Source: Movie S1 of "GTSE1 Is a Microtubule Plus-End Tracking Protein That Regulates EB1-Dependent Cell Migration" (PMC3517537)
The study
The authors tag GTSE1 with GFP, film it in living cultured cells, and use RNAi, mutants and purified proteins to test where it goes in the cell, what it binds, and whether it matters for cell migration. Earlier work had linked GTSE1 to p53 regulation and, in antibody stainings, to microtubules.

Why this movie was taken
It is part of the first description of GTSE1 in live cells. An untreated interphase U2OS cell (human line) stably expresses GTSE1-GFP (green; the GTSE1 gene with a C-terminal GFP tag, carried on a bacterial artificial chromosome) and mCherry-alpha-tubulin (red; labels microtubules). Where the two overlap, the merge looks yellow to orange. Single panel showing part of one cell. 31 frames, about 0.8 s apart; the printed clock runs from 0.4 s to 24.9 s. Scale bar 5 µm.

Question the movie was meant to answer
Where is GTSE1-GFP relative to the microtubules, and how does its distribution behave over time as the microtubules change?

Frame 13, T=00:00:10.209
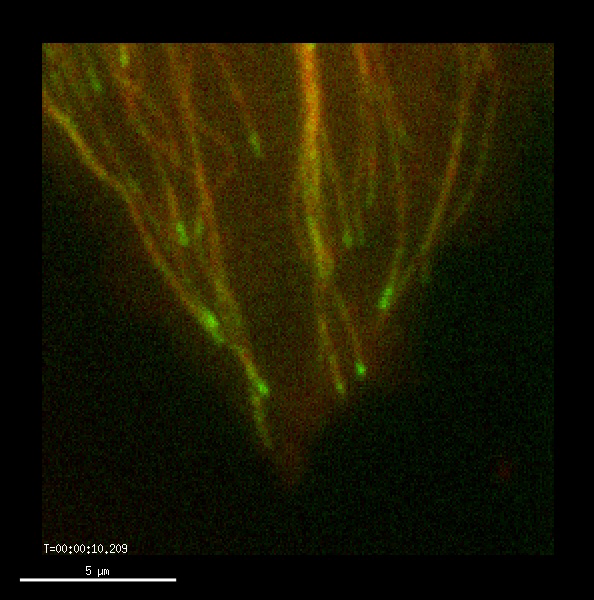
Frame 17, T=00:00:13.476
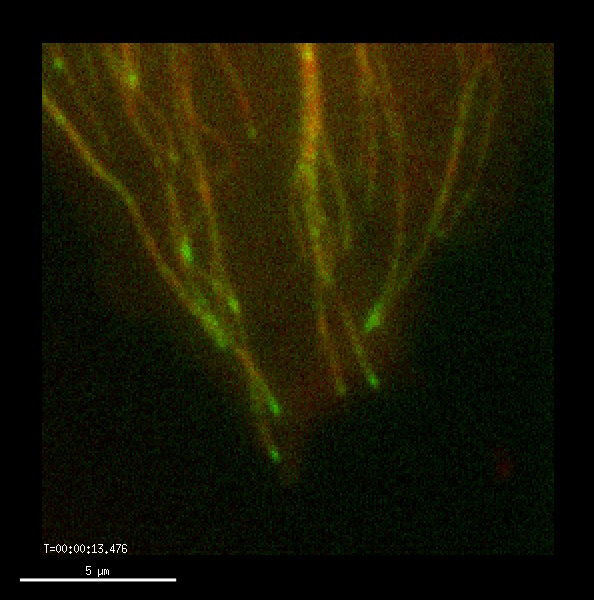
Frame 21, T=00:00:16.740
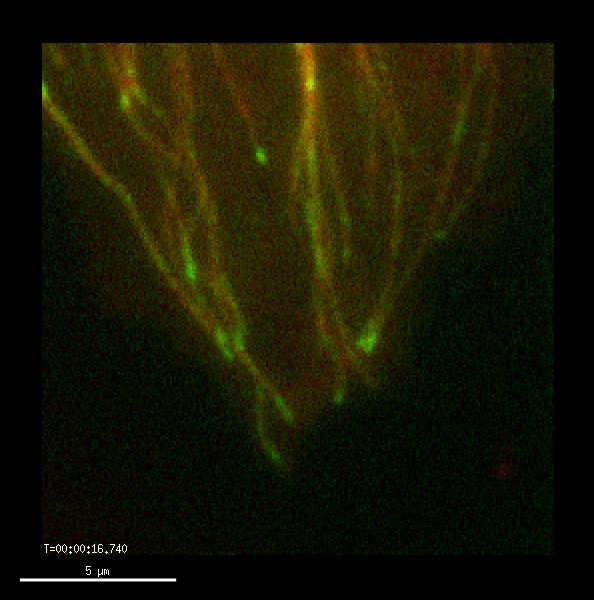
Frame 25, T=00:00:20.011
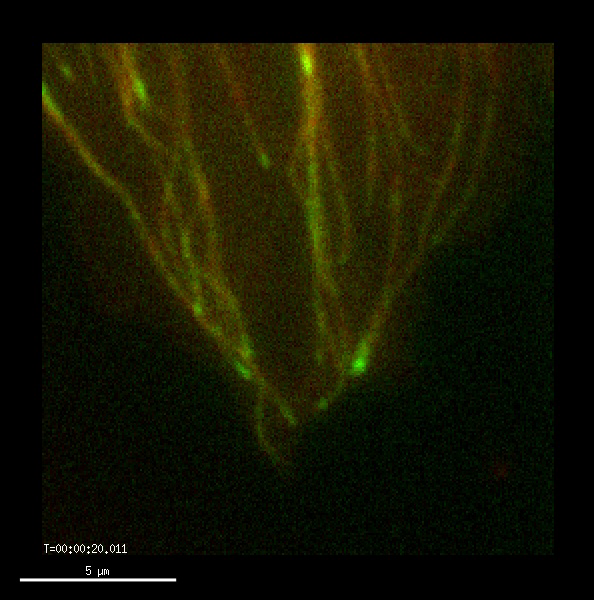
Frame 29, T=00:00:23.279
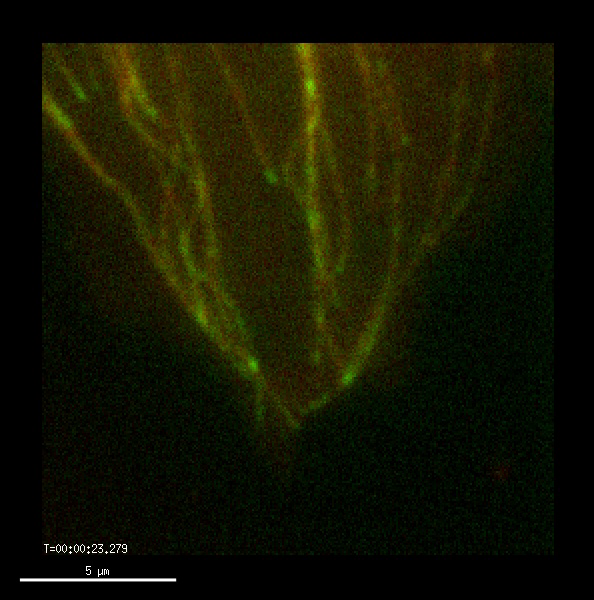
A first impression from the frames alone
A microtubule end stays parked for about 7 s without a bright GTSE1 cap, then GTSE1 flares before a small advance. Frames: the end carries a bright GTSE1 spot at 11.8-12.7 s and loses it by 13.5 s. The filament end then stays within a few tenths of a µm until about 20.0 s without shrinking. A compact GTSE1 spot returns at 20.8-21.6 s at nearly the same place and dims at 22.5 s. The end then seems about 0.3 µm farther out at 23.3 s with weak signal. Established knowledge: ends without a stabilising cap usually shrink quickly. Inference: the end is held by something else (edge-independent anchoring, a pause factor, or very slow tubulin exchange), and GTSE1 binding may return before measurable elongation. The notes describe only the initial loss. Overlapping filaments or a second microtubule arriving along the first could mimic this.

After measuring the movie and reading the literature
A microtubule end pauses, then GTSE1 returns
One microtubule end in one living human cell stopped growing and lost its bright GTSE1 spot for about 7 seconds without shrinking measurably, and the spot came back around the time the end moved forward, in an order this movie cannot resolve.

Microtubule plus ends grow, shrink and pause. GTSE1 is carried to growing ends by EB1 and also sits weakly along the lattice (source paper). The first reader noted an end near the central bundle that sat still for about 7 s without a bright GTSE1 spot, with GTSE1 then flaring before a small advance. I examined 2 ends in this one cell. One parked without bright GTSE1; the other drew back. EB1 was not imaged and frames are 0.8 s apart, so cause and order cannot be tested here.

The pause is real. At the parked end GTSE1 falls from 105 and 85 units at 11.8 and 12.7 s to 32-37 over the next three frames, close to the shaft signal. Tubulin at the tip does not fall (20-28 units, frames 15-29), so the end does not measurably shrink and a focus change is unlikely. Shifts below about 0.2-0.3 µm would be missed. A marginal green spot appears at 15.9-16.7 s.

The claimed order is not confirmed. The returning spot at 20.8 s is already about 0.3 µm farther out, and tubulin ahead of the end jumps in that same frame, from 5.3±2.6 to 20.9±2.5. A dedicated timing test gave mixed signs. Tubulin close to the old end rises at 19.2 s, when GTSE1 is lowest. Against my reading, in a narrow strip farther ahead green has made 0.27 of its rise at 20.0 s and red 0.01, though the ranges overlap, and single-frame green edges lie beyond red in frames 22 and 25.

A second filament sliding along the first is disfavoured: shaft tubulin, corrected for bleaching, shows no step, and the kymograph has no continuous sloped track. The second end lost GTSE1 as it drew back and regrew as GTSE1 brightened. The other three movies opened lack tubulin; a restart count there proved to be a tracking-gap effect.

The best explanation, by inference, is an ordinary pause: the EB1 sites decay when assembly stops and reload when it resumes. What holds the end is unknown. The nearest opened paper reports CLASP-dependent pauses with weak EB3 and later recovery. Caps lasting seconds, comet loss on pausing and EB-3 comet length following growth are also in print. Figure 1A shows stills of this cell and Fig S2 EB3 tracks after RNAi, without pauses. What remains new is one example with GTSE1.

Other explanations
1. GTSE1 or EB1 reloads before elongation and promotes it (first reader). For: the small green lead at frame 25 in the narrow strip, green edges ahead in frames 22 and 25, a small later step as green fades. Against: ranges overlap; tubulin near the old end already rises in frame 24 with green lowest; flare is already displaced 0.3 µm. Not excluded; about 0.08.
2. Second comet or microtubule running along the first. For: nearby filaments; a blob at y about 214 in frame 23. Against: shaft red over mean red is 0.42-0.56 from frame 17 on, no step at 25-27; no continuous sloped track; the blob would need about 0.6 µm/s, whereas the second end regrew at about 0.3 µm/s (from a check positions). A partial-sheet 'tip repair' comet is not excluded. About 0.12.
3. Sideways bending of the end, or its overlap with the bundle as it shifts left, mimicking advance. For: the tip x moves from 346 to 340. Against: green and red both appear farther along and stay. About 0.03.
4. Focus change, bleaching or noise. Red at the tip stays while green falls threefold; bleaching is slow. About 0.02.

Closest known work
Nearest: PMC6035287 (passages opened). CLASP TOG2-S with EB3: pauses or very slow growth up to about 60 s with weak EB3 at tips; growth restored by a catching-up EB comet, seen in vitro and in cells. Same: pause with weak end-marker signal and recovery. Differs: CLASP and EB3, mostly purified. Left as new: only that GTSE1 behaves so at one end in one U2OS cell.
PMC4829430 (passages opened): EB cap size fluctuates; ends last several seconds after tubulin washout. Differs: in vitro, ends in catastrophe.
PMC8606533 (passages opened): EB-3 comets in cells, decoration time about 2 s; comet length follows preceding, not subsequent, growth.
PMC5383399 (passages opened): KIF21B pausing; states that pausing would make the EB comet disappear.
PMC3517537: source, opened.
PMC1971230 was searched for 'paus' with no match.

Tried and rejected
Automatic ridge tracking jumped onto the bright bundle; fits discarded. Single-frame red edge fits unstable after frame 26; replaced by fixed windows. Second end: red edge too noisy to time. Restart count in S3 and S5 looked positive, but the along-axis control shows a tracking-gap effect. My earlier statement that GTSE1 return and advance are strictly simultaneous was dropped after the timing test gave mixed order. Frame 20-21 spot left as marginal.

